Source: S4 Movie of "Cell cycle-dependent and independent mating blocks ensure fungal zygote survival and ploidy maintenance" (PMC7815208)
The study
The authors film Schizosaccharomyces pombe cells mating under nitrogen starvation, when two haploid gametes fuse into a zygote, and compare wild type with mutants lacking the meiotic regulators Mei3, Mei2 or both. They ask what each protein does in the zygote after fusion.

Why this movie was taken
It follows the growth machinery in the four genotypes. Rows, top to bottom: wild type (WT), mei3Δ, mei2Δ, mei3Δ mei2Δ. Columns, left to right: DIC (transmitted light), Scd2-GFP (green; scaffold that binds active Cdc42, a polarity and growth regulator), Myo52 (magenta; type V myosin that delivers secretory vesicles to growth and fusion sites). The frame label says Myo52-mCherry; the caption and text say Myo52-tdTomato. Wide-field, single plane, one image every 10 min; the printed clock runs from 00:00 to 23:50 (h:min). Scale bar 5 µm. Yellow outlines mark a chosen cell pair in each row; arrowheads added by the authors point to Myo52 signal.

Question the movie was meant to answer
Where and when do Scd2 and Myo52 signals appear in cells before and after fusion, how long do they last, and does this differ between genotypes?

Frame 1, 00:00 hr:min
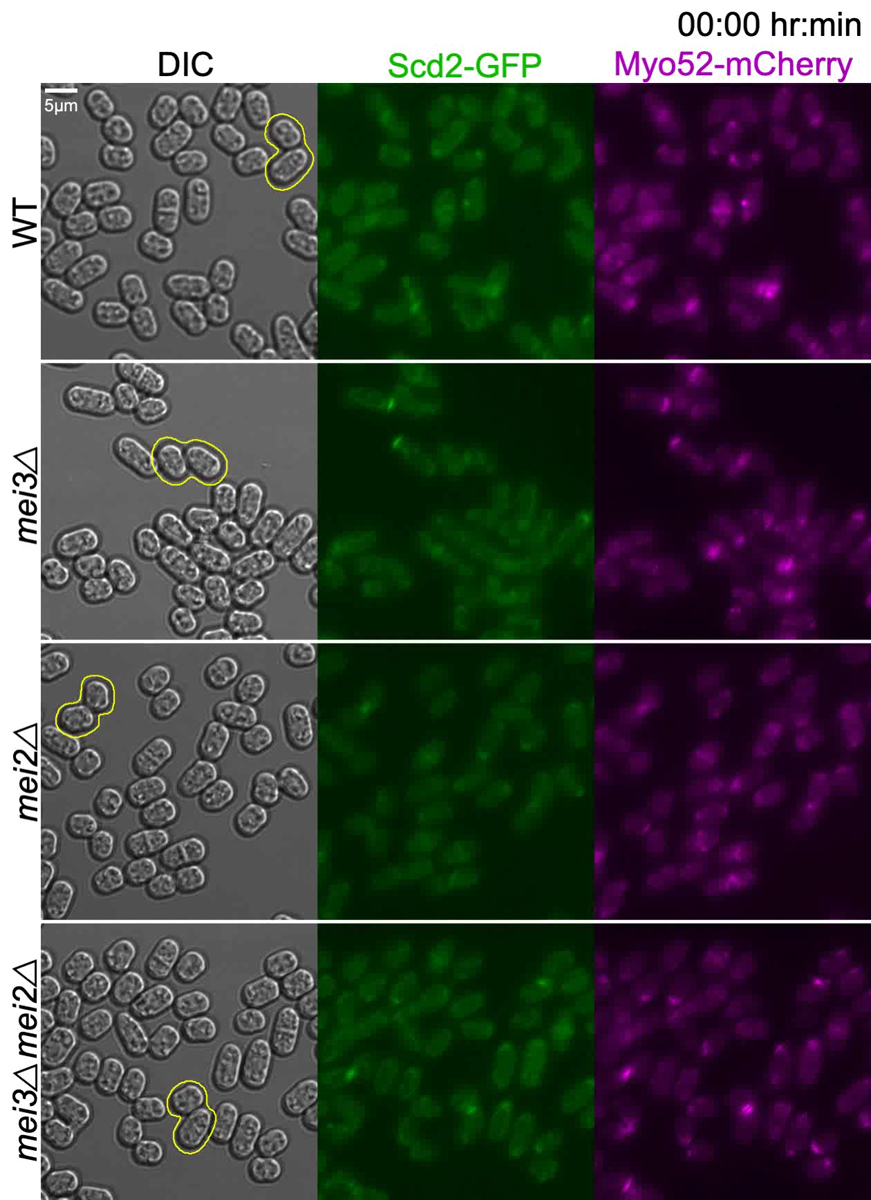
Haploid *S. pombe* cells starved of nitrogen are preparing to mate, and this movie follows the machinery that will direct their growth. Scd2 marks where Cdc42 is active on the cortex. Myo52 carries secretory vesicles along actin cables to such sites. From other work, a pheromone-stimulated partner's Cdc42 patch first samples the cortex, then stabilises toward its mate (PMC6070293), and vesicles carrying wall-digesting enzymes are concentrated at an actin fusion focus (PMC9671092). Fusion then induces Mei3, which inhibits the kinase Pat1 and so frees the RNA-binding protein Mei2 to drive meiosis. Removing either protein, or both, tests what each does to growth polarity once a zygote exists.

At this point, the outlined pairs in all four genotypes are still two separate short, rounded cells, touching but without clear mating projections. Scd2 is mostly diffuse, while Myo52 forms more numerous spots and bands. The outlined mei2Δ and double-mutant contacts already hold both proteins, so some of these sites are probably mating sites. Others probably belong to division, since a few cells, including one in wild type, carry a septum, where both proteins also work. With Mei3 not expected before fusion, any difference between rows now more likely reflects asynchrony than genotype.

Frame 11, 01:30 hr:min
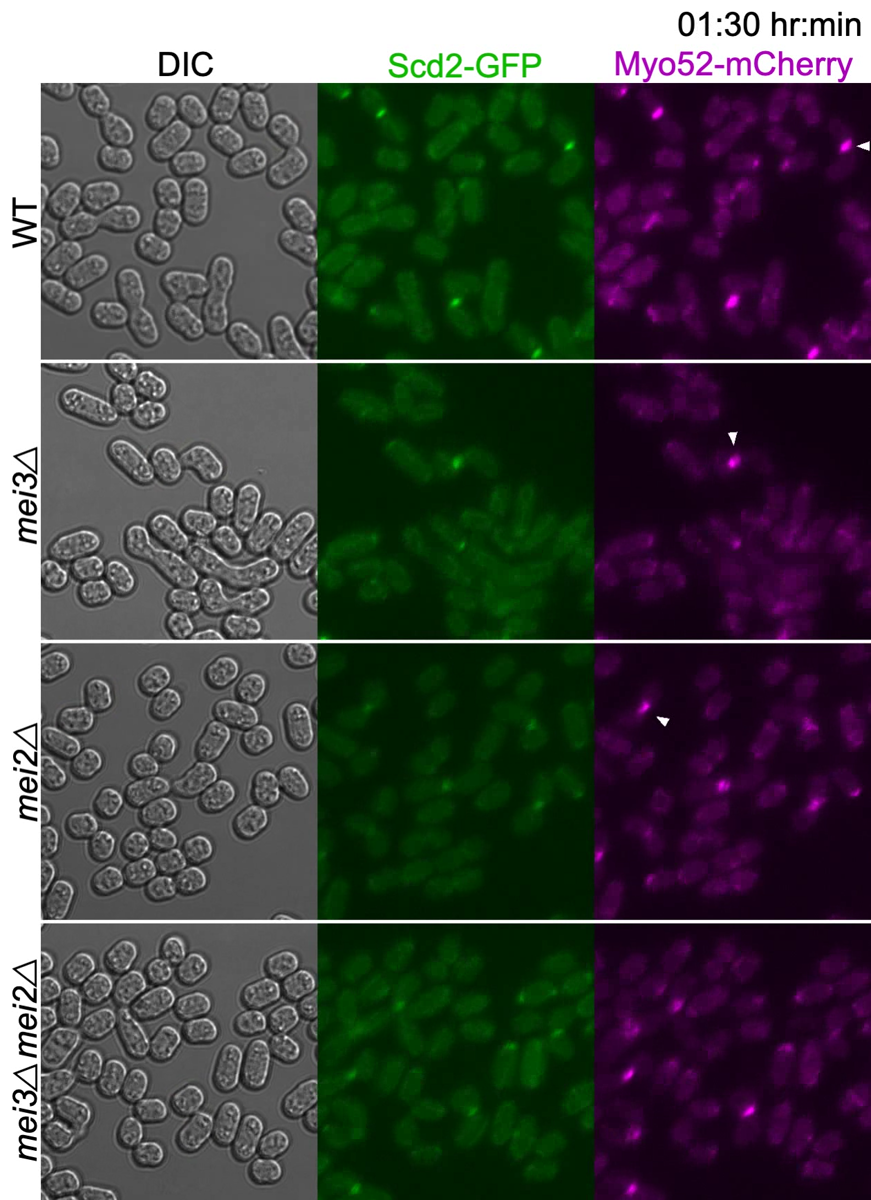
The outlined gametes are concentrating their growth machinery where they meet, as expected when vesicle delivery narrows to a fusion focus. In wild type and mei3Δ, the scattered early signal resolves over about an hour into one compact Myo52 focus with Scd2 at the contact, and the mei3Δ partner bends toward its mate. The mei2Δ pair has carried both proteins at its contact since the start, and by 01:30 its Myo52 focus is almost as strong as the wild-type one, with weaker Scd2. The double-mutant pair has also had both at its contact throughout. All four pairs still look like two cells, so neither protein seems needed to build the focus.

Neighbouring pairs are further ahead. Several wild-type and mei3Δ pairs have become continuous, elongated bodies and probably fused, though no marker shows cytoplasmic mixing. Their bright Myo52 foci faded around this change, suggesting that focus disassembly does not require Mei3.

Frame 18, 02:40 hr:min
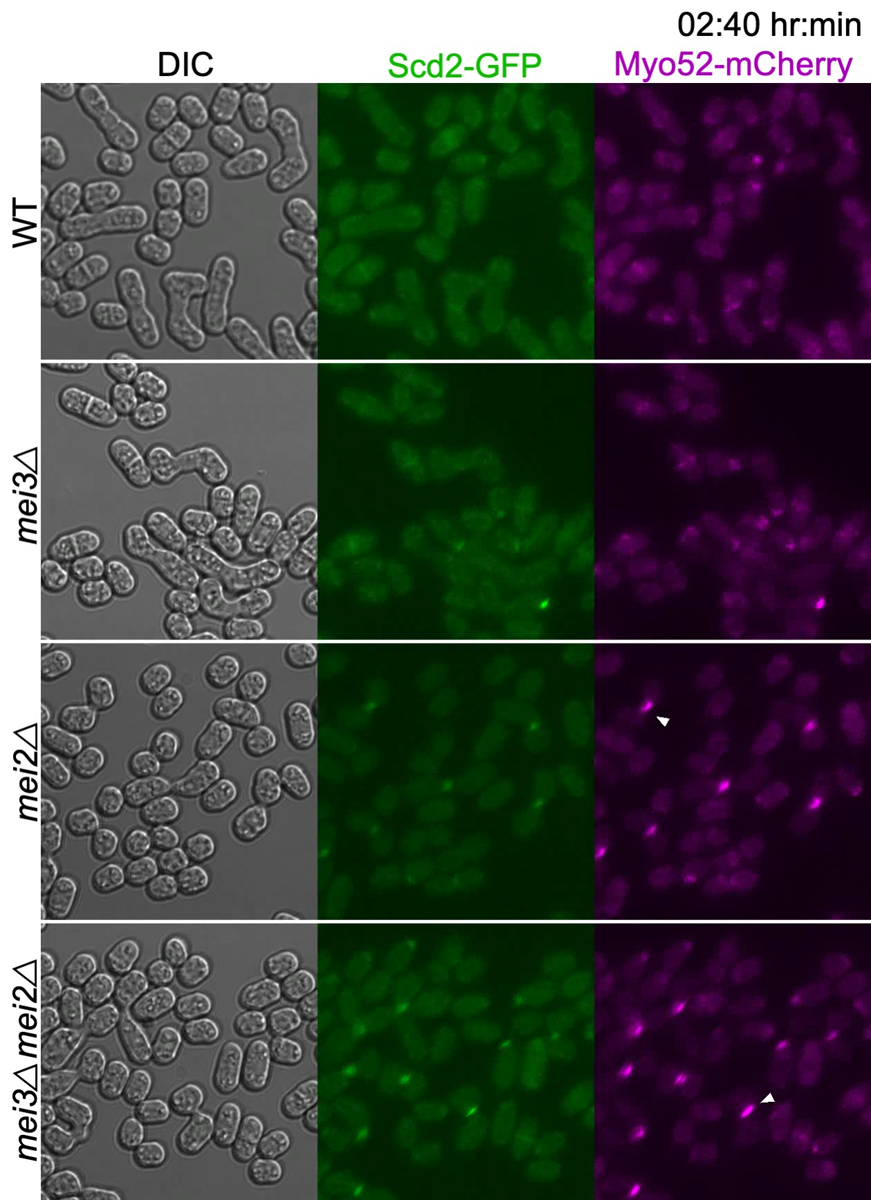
The outlined wild-type and mei3Δ gametes now appear to have fused, and they take their fusion machinery down in order, with active Cdc42 leaving before the vesicle motor. In wild type, Scd2 drops to background between 01:40 and 01:50, while Myo52 stays concentrated, breaks into spots by 02:10 and is gone by 02:20. In mei3Δ, Scd2 weakens from 02:00 and is lost by 02:20, whereas Myo52 is still compact at 02:10, scatters at 02:20 and fades by 02:50. Each pair is becoming one continuous body. The remaining Myo52 probably sits on actin that is no longer renewed once Cdc42 signalling stops. A second wild-type pair loses its focus more gradually. Since mei3Δ does this too, dismantling the focus does not require Mei3. Neither outlined zygote has yet rebuilt a strong polarity site.

The mei2Δ and double-mutant pairs are still two cells, and their Myo52 foci have brightened, with Scd2 alongside. They are probably still digesting the wall between them. Later pairing or slower fusion could explain the lag, so it does not yet show a role for Mei2. One mei3Δ neighbour condenses a new focus, confirming asynchrony within a genotype.

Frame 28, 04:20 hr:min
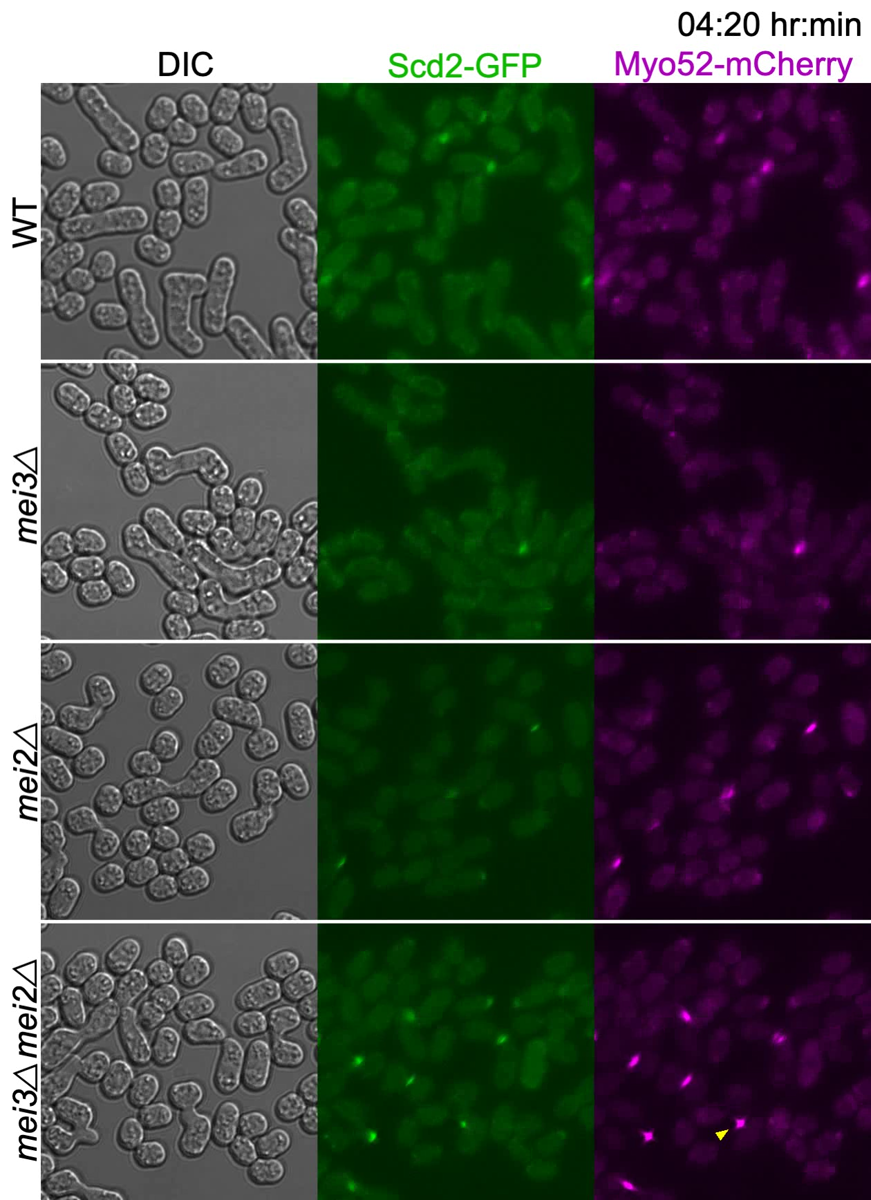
The mei2Δ and double-mutant gametes now appear to cross into the zygote state, and their fusion machinery follows different courses. In the marked mei2Δ pair, the compact focus is full at 03:10, weakens through 03:30 and is dismantled by 03:50, Scd2 slightly ahead of Myo52, as the two cells become one body joined by a neck. Another mei2Δ pair opens similarly while its focus spreads out. Mei2 is therefore not strictly needed for fusion or for taking the focus down.

The marked double-mutant pair opens its neck at about 03:20. Scd2 halves there, then recovers fully by 03:50, while Myo52 never visibly drops, and the focus slides off the neck onto the flank of one lobe. Cdc42 polarity was probably reset almost at once, using machinery left over from fusion. Without a mixing marker, the moment of fusion is inferred from shape.

The earlier wild-type zygotes keep only small Myo52 spots. The mei3Δ zygote is less quiet: at 03:20 to 03:30, about an hour after its focus dispersed, Scd2 and Myo52 gather briefly at one lobe, then fade. A touching neighbour could add some of this signal. Nearby unfused wild-type and mei3Δ cells assemble bright new Scd2–Myo52 foci, showing that mating continues around the zygotes.

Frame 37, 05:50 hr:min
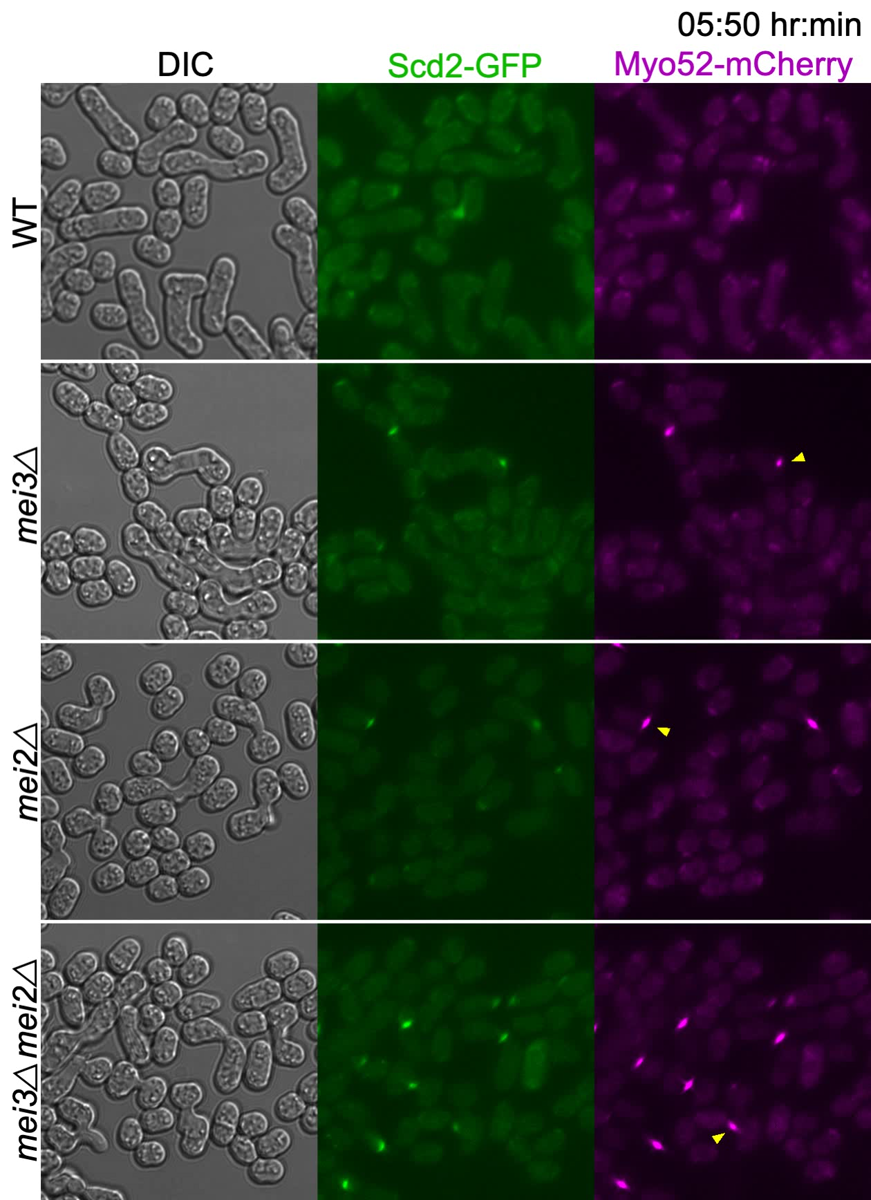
The mutant zygotes are now rebuilding Cdc42 polarity after fusion, while the outlined wild-type zygote keeps only small Myo52 spots. In mei3Δ, the zygote explores before committing: weak Myo52 marks one end at 04:50, then a Scd2 patch with Myo52 sits at the opposite end from 05:00, fades by 05:40, and is a compact focus of both at 05:50. The marked mei2Δ zygote builds a focus on the flank of one lobe between 05:10 and 05:30, Myo52 leading the detectable Scd2, and holds it, about an hour and a half after losing its fusion focus. The marked double-mutant zygote keeps its focus on the flank beside the neck throughout. Having left the neck, this focus looks more like renewed polarity than a lingering fusion site.

These sites resemble the exploratory patches and foci of gametes, so the zygotes are probably still responding to pheromone. Mei3 and Mei2 may both be needed to silence that response. Outgrowth has begun where a focus formed early: a neighbouring double-mutant zygote lengthens a blunt tube with both proteins at its tip, and a mei2Δ neighbour has a small stub.

Elsewhere, a wild-type pair loses its focus by 05:10 and becomes one body, so later fusions there still end in dismantling.

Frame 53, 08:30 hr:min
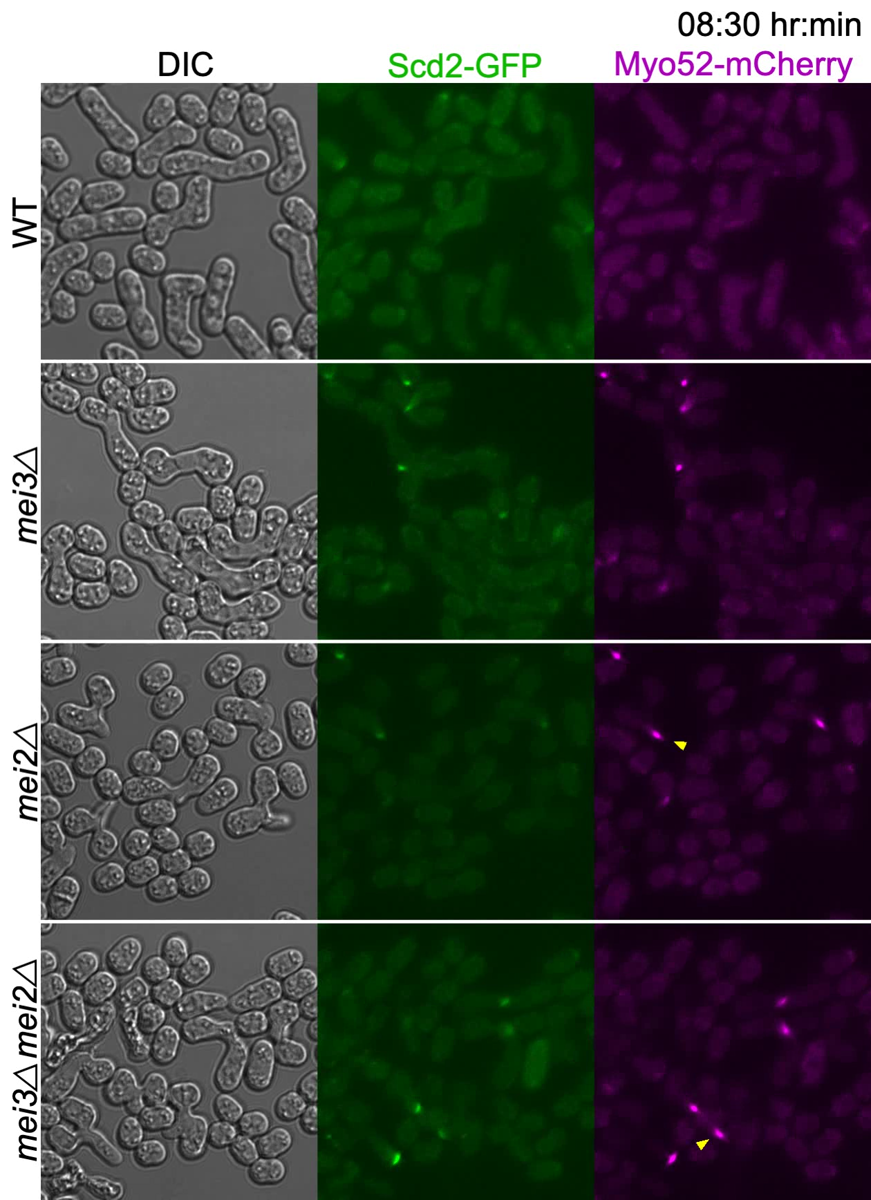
The mutant zygotes lacking Mei2 are now turning restored Cdc42 polarity into outgrowth, as vesicle delivery by Myo52 remodels the wall. In the marked mei2Δ zygote, the focus persists and moves outward at the tip of a growing projection. The marked double-mutant focus behaves alike, advancing about 3 µm from the flank at the head of a lateral projection, while a nearby focus travels with a longer tube. Neighbouring mei2Δ zygotes also extend clear projections.

The mei3Δ zygote behaves differently: its end focus weakens at 06:20, returns at 06:40 and is gone by 07:10, without obvious growth. It probably failed to stabilise that site, so Mei2 may still restrain polarity without Mei3, though one zygote cannot show this.

A late wild-type pair gathers both proteins at its contact from 05:40 and tightens them into one focus. Scd2 falls at 07:30 and Myo52 by 07:50, as the pair becomes one body that does not rebuild it.

Several double-mutant zygotes become shrunken and granular, probably by lysis. At least two still carried a bright Scd2–Myo52 focus one or two frames earlier, at 06:00 and 06:40. This fits misdirected wall digestion, although no marker reports the wall itself.

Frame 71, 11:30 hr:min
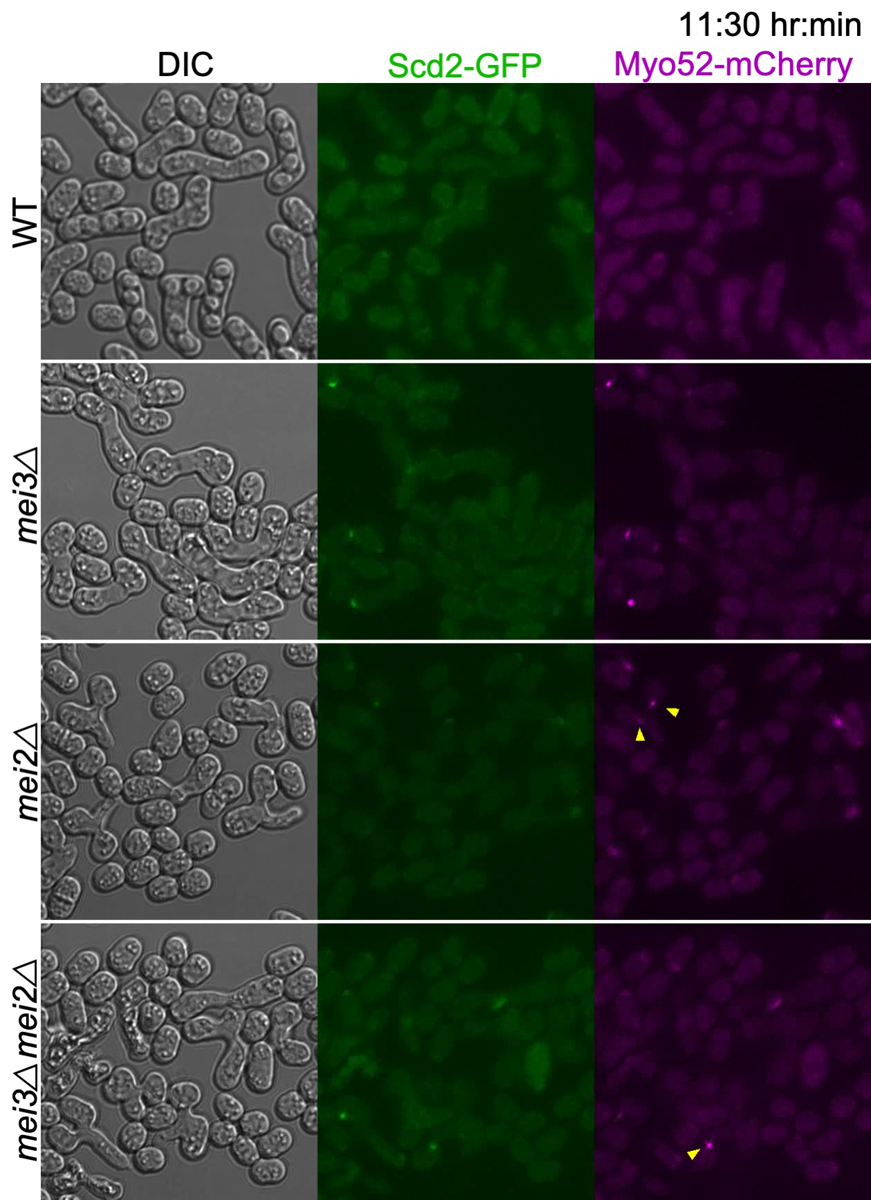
The wild-type zygotes have now moved from mating into sporulation. Several that were smooth-bodied at 08:30, including the outlined one, contain rows of rounded spores by 11:30, without rebuilding a strong Scd2–Myo52 focus. Spores imply completed meiosis, and none are evident in the mutant zygotes, as expected if Mei3 and Mei2 drive that programme.

The mutants keep polarity machinery active but reposition it. The marked mei2Δ zygote holds its focus at the projection tip until 10:10, about five hours after building it and after some 4 µm of advance, then loses it within 20 min. By 10:40 a new Scd2–Myo52 site stands on the other lobe, and by 11:20 a third is forming, as if the freed factors moved on. It probably abandoned an outgrowth that found no partner. The marked double-mutant focus still leads its projection, now about 5 µm from where it left the neck region.

Two neighbouring double-mutant foci draw close. One sits at the contact of two cells that met tip to tip. The other heads a projection from an adjacent zygote, growing toward that contact until 10:10, then spreading and losing Myo52 by 11:20. This could be attempted re-mating, though refusion is not shown.

The outlined mei3Δ zygote stays quiet, while foci elsewhere in its row come and go.

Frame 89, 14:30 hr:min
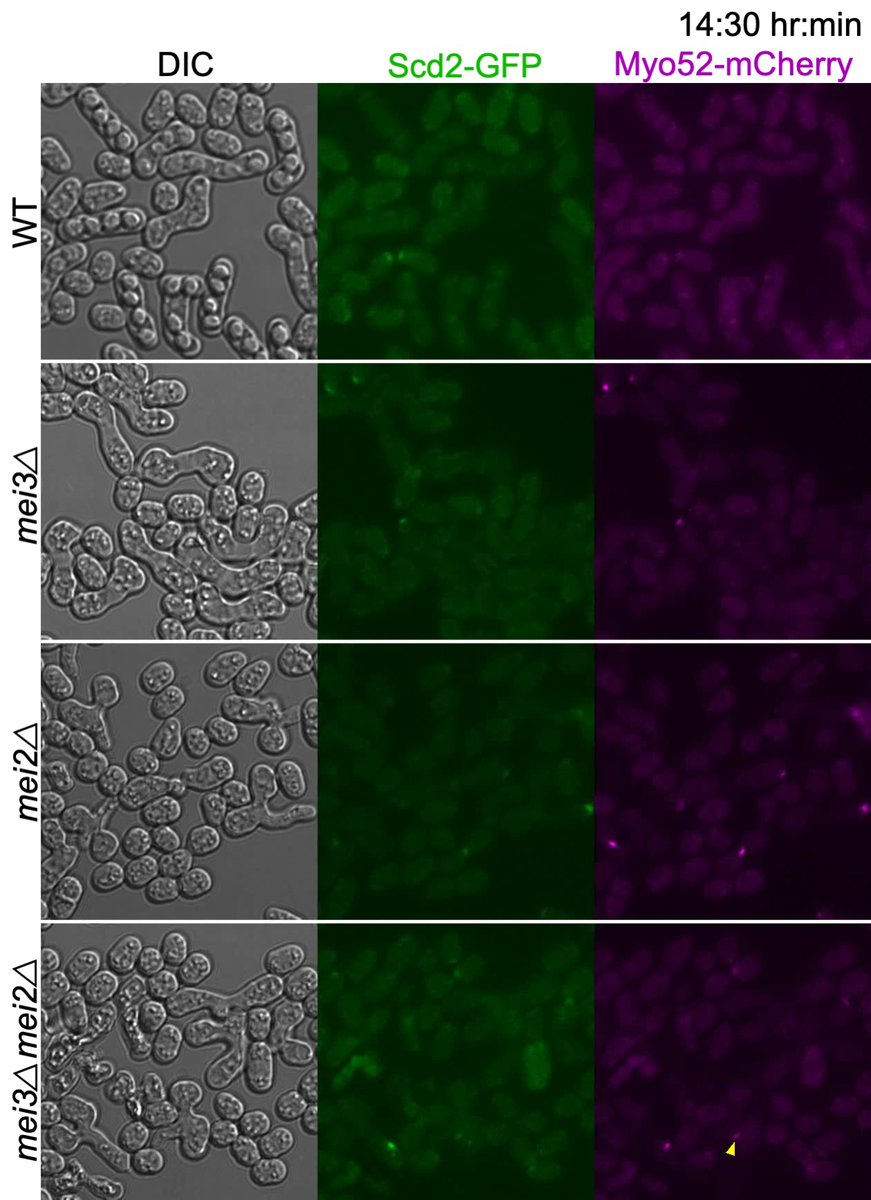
The mutant zygotes are still choosing and discarding polarity sites, as if Cdc42 patches compete for a limited pool of polarity factors. In the marked mei2Δ zygote, the weaker of two Myo52 sites takes over by 12:00 and is strongest at 12:20 to 12:30. It fades through 13:30 and is gone by 14:00. The marked double-mutant zygote loses its projection focus by 13:00, then builds a faint Myo52 site elsewhere from about 13:20, joined later by Scd2. Where a site stays stable, growth follows: a neighbouring mei2Δ tube lengthens with both proteins at its tip.

Wild-type zygotes stay without strong foci while spores become sharper and more refractile, probably as their walls mature. Late gametes remain responsive: two adjacent wild-type cells form facing Scd2–Myo52 patches by 14:30, so the quiet asci do not reflect a general loss of polarity capacity.

A double-mutant pair still completes mating: its contact focus, bright at 12:10, is gone by 13:00, and the two cells form one necked body by 14:30. Its fusion focus was therefore dismantled without Mei3 or Mei2.

In mei3Δ, foci mostly flicker, but one zygote near the marked one repeatedly rebuilds a site at the same end from 13:00. A mei2Δ cell turns granular and shrinks by 14:20, so probable lysis is not confined to the double mutant.

